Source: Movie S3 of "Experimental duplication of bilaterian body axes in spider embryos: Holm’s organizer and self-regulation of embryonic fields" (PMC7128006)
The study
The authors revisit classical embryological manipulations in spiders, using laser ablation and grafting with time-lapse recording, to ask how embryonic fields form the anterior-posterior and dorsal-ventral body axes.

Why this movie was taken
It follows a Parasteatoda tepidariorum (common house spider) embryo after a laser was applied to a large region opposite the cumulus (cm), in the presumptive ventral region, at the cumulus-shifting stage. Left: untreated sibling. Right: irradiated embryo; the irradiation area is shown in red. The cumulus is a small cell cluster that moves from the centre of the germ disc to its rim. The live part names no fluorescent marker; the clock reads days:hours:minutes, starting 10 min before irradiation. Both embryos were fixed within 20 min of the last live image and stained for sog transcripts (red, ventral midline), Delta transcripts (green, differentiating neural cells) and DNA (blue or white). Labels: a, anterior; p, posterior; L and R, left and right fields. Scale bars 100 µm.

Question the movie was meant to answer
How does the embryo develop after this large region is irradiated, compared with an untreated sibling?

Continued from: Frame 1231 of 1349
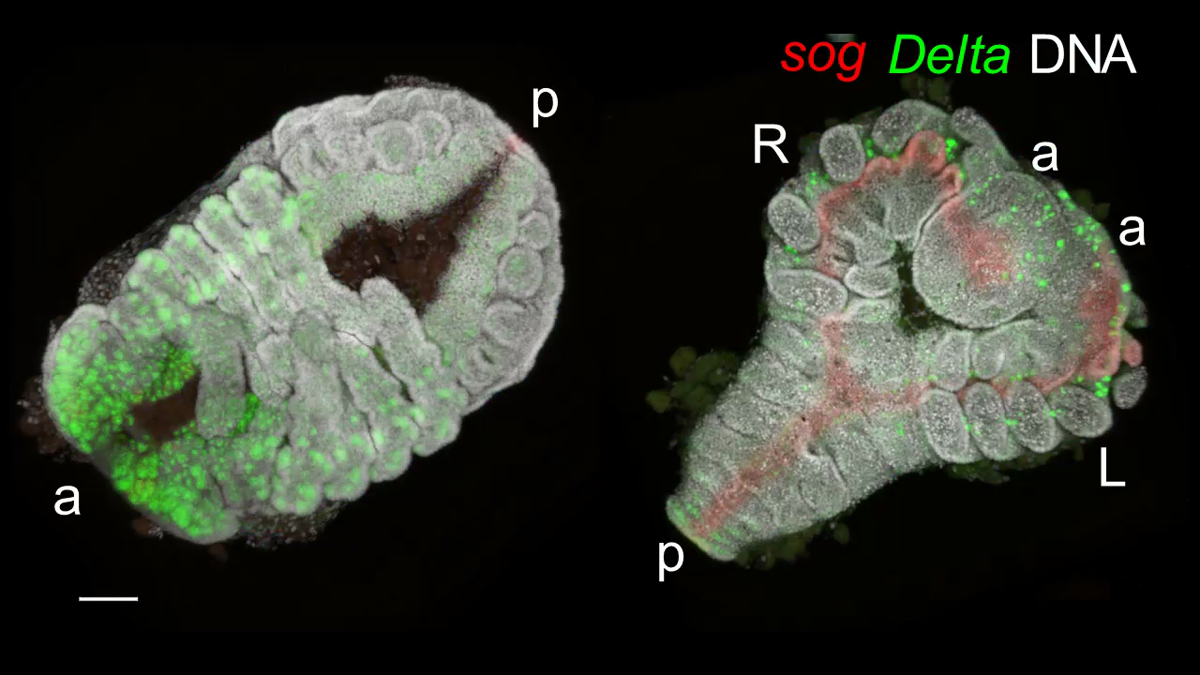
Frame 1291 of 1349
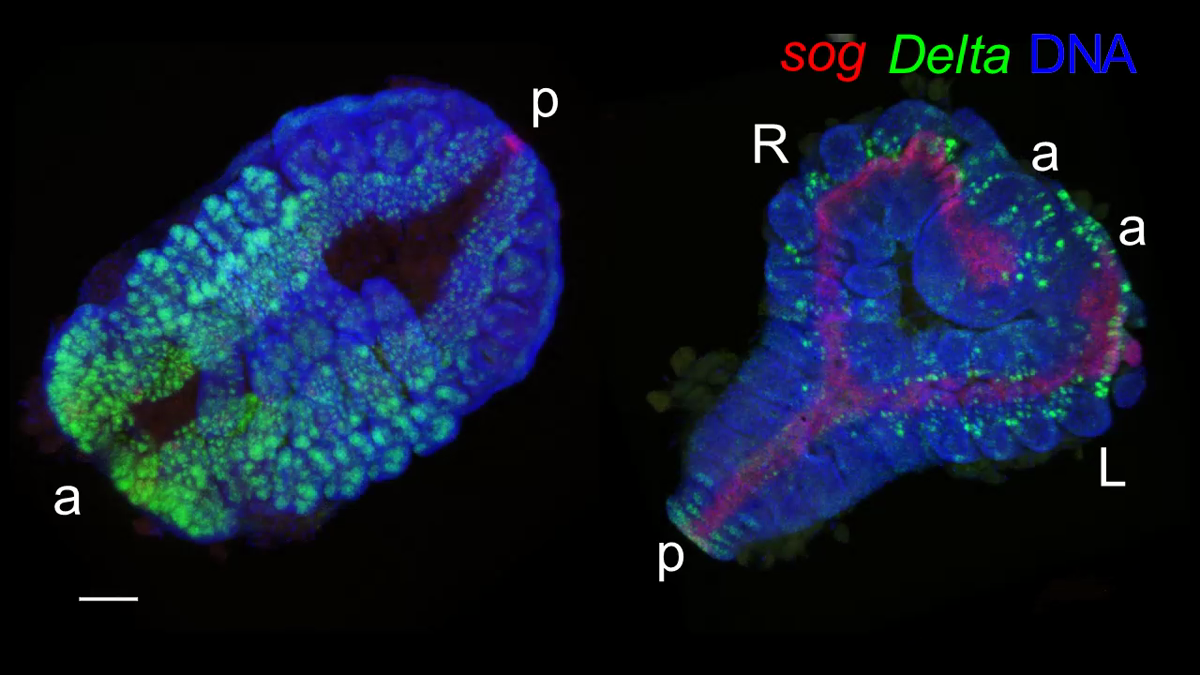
These are still the same fixed embryos, with no development between views. This rendering shows signal beneath the limb buds, so it probably includes deeper tissue.

In the twin, the right sog midline is now unbroken from the fork to its head; the earlier gaps were where limb buds covered it. Delta-positive cells lie in punctate groups on both sides of each leg-region midline, clearest along the left axis, and bright single groups dot the joined head region. Each regulated field therefore made not just a ventral midline but neural tissue flanking it, including on the wound side, as expected if the whole dorsal-ventral pattern was rebuilt.

The sibling's Delta groups are large and crowded in the head and leg segments, then become fine dots along both posterior halves. The twin's shared trunk has little Delta except bands at its posterior tip, perhaps linked to segment formation. Even in this deeper view, Delta covers about one fifth as much of the twin's tissue as of the sibling's, if both are displayed alike. Neurogenesis is therefore under way in the twin but less extensive, probably because it is at an earlier stage, though real reduction remains possible.

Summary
The spider germ disc forms its body from signals spread across a sheet of cells: centre-to-rim position foreshadows posterior to anterior, and in other work cumulus-derived Dpp and its antagonist Sog set dorsal and ventral fates. In the untreated embryo, the cumulus set off by about 2 h and reached the rim by 5–5.7 h, the dorsal field opened widely by 17–22 h, limb buds appeared at 30–33 h, and by 48–54 h long legs from the two sides had grown toward each other over the ventral side.

In the treated embryo, the irradiated ectoderm fissured within 10–20 min and tore loose at about 3 h, while the spared cumulus still completed its shift by about 2 h. The gap narrowed at first because the dead mass settled back, then as tissue crept outward, but the outer part did not visibly rejoin. By 22 h 30 min the embryo had one posterior and two anterior ends. Scallops were clear by 23–24 h in the right field and 26–28 h in the left, and unmistakable buds stood out by 54 h 30 min. Nothing was shown from then until the last live view at 68 h 10 min. Staining then revealed a twin with a Y-shaped midline: one *sog* line along a shared trunk, forking into two.

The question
After a large presumptive ventral region was destroyed, the embryo developed as a partial twin rather than as one embryo lacking ventral tissue. The left and right fields each formed an anterior end, a *sog* midline and limb buds on both sides, joined to one posterior trunk; the sibling formed one axis. For this embryo the movie answers clearly: frames 64–139 show the injury, 472 the two anterior ends, and 1111–1291 the duplicated midlines. It answers only partly how this happened. No live marker shows when each midline arose, which cells made it or how signalling changed, and one treated embryo cannot show how often twinning occurs.

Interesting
1. The fork lies near the base of the leg-bearing region, and the two heads look continuous or overlapping, so the arms ring a small yolk window. Wound depth toward the disc centre may set where the axis splits, and the anterior edges may have met later. Moderately sure of the arrangement, unsure of the cause. Test: vary ablation depth and map the fork and head junction against segment and head markers.

2. Each field carries limb buds on its wound side, although only one cumulus was seen. Wound-side cells may have acquired lateral or dorsal fates by rescaled Dpp/Sog signalling, or from a new Dpp source; partly duplicated germ bands after *FoxB* knockdown in this species have been attributed to ectopic Dpp and an extra dorsal field (PMC7128009). Confident of the limbs, not the mechanism. Test: stain pMad, *dpp* and *sog* every few hours after ablation, then repeat with *sog* or *dpp* knockdown.

3. The treated embryo began ahead but finished with shorter limbs, about one fifth of the sibling's Delta area and an unsplit trunk midline, whereas the sibling's posterior halves had parted, probably in inversion. Regulation may delay development, or wounding may slow it. Fairly sure of the lag. Test: compare stage-matched embryos with equal-sized wounds that do not twin, and follow some longer to see whether inversion occurs.

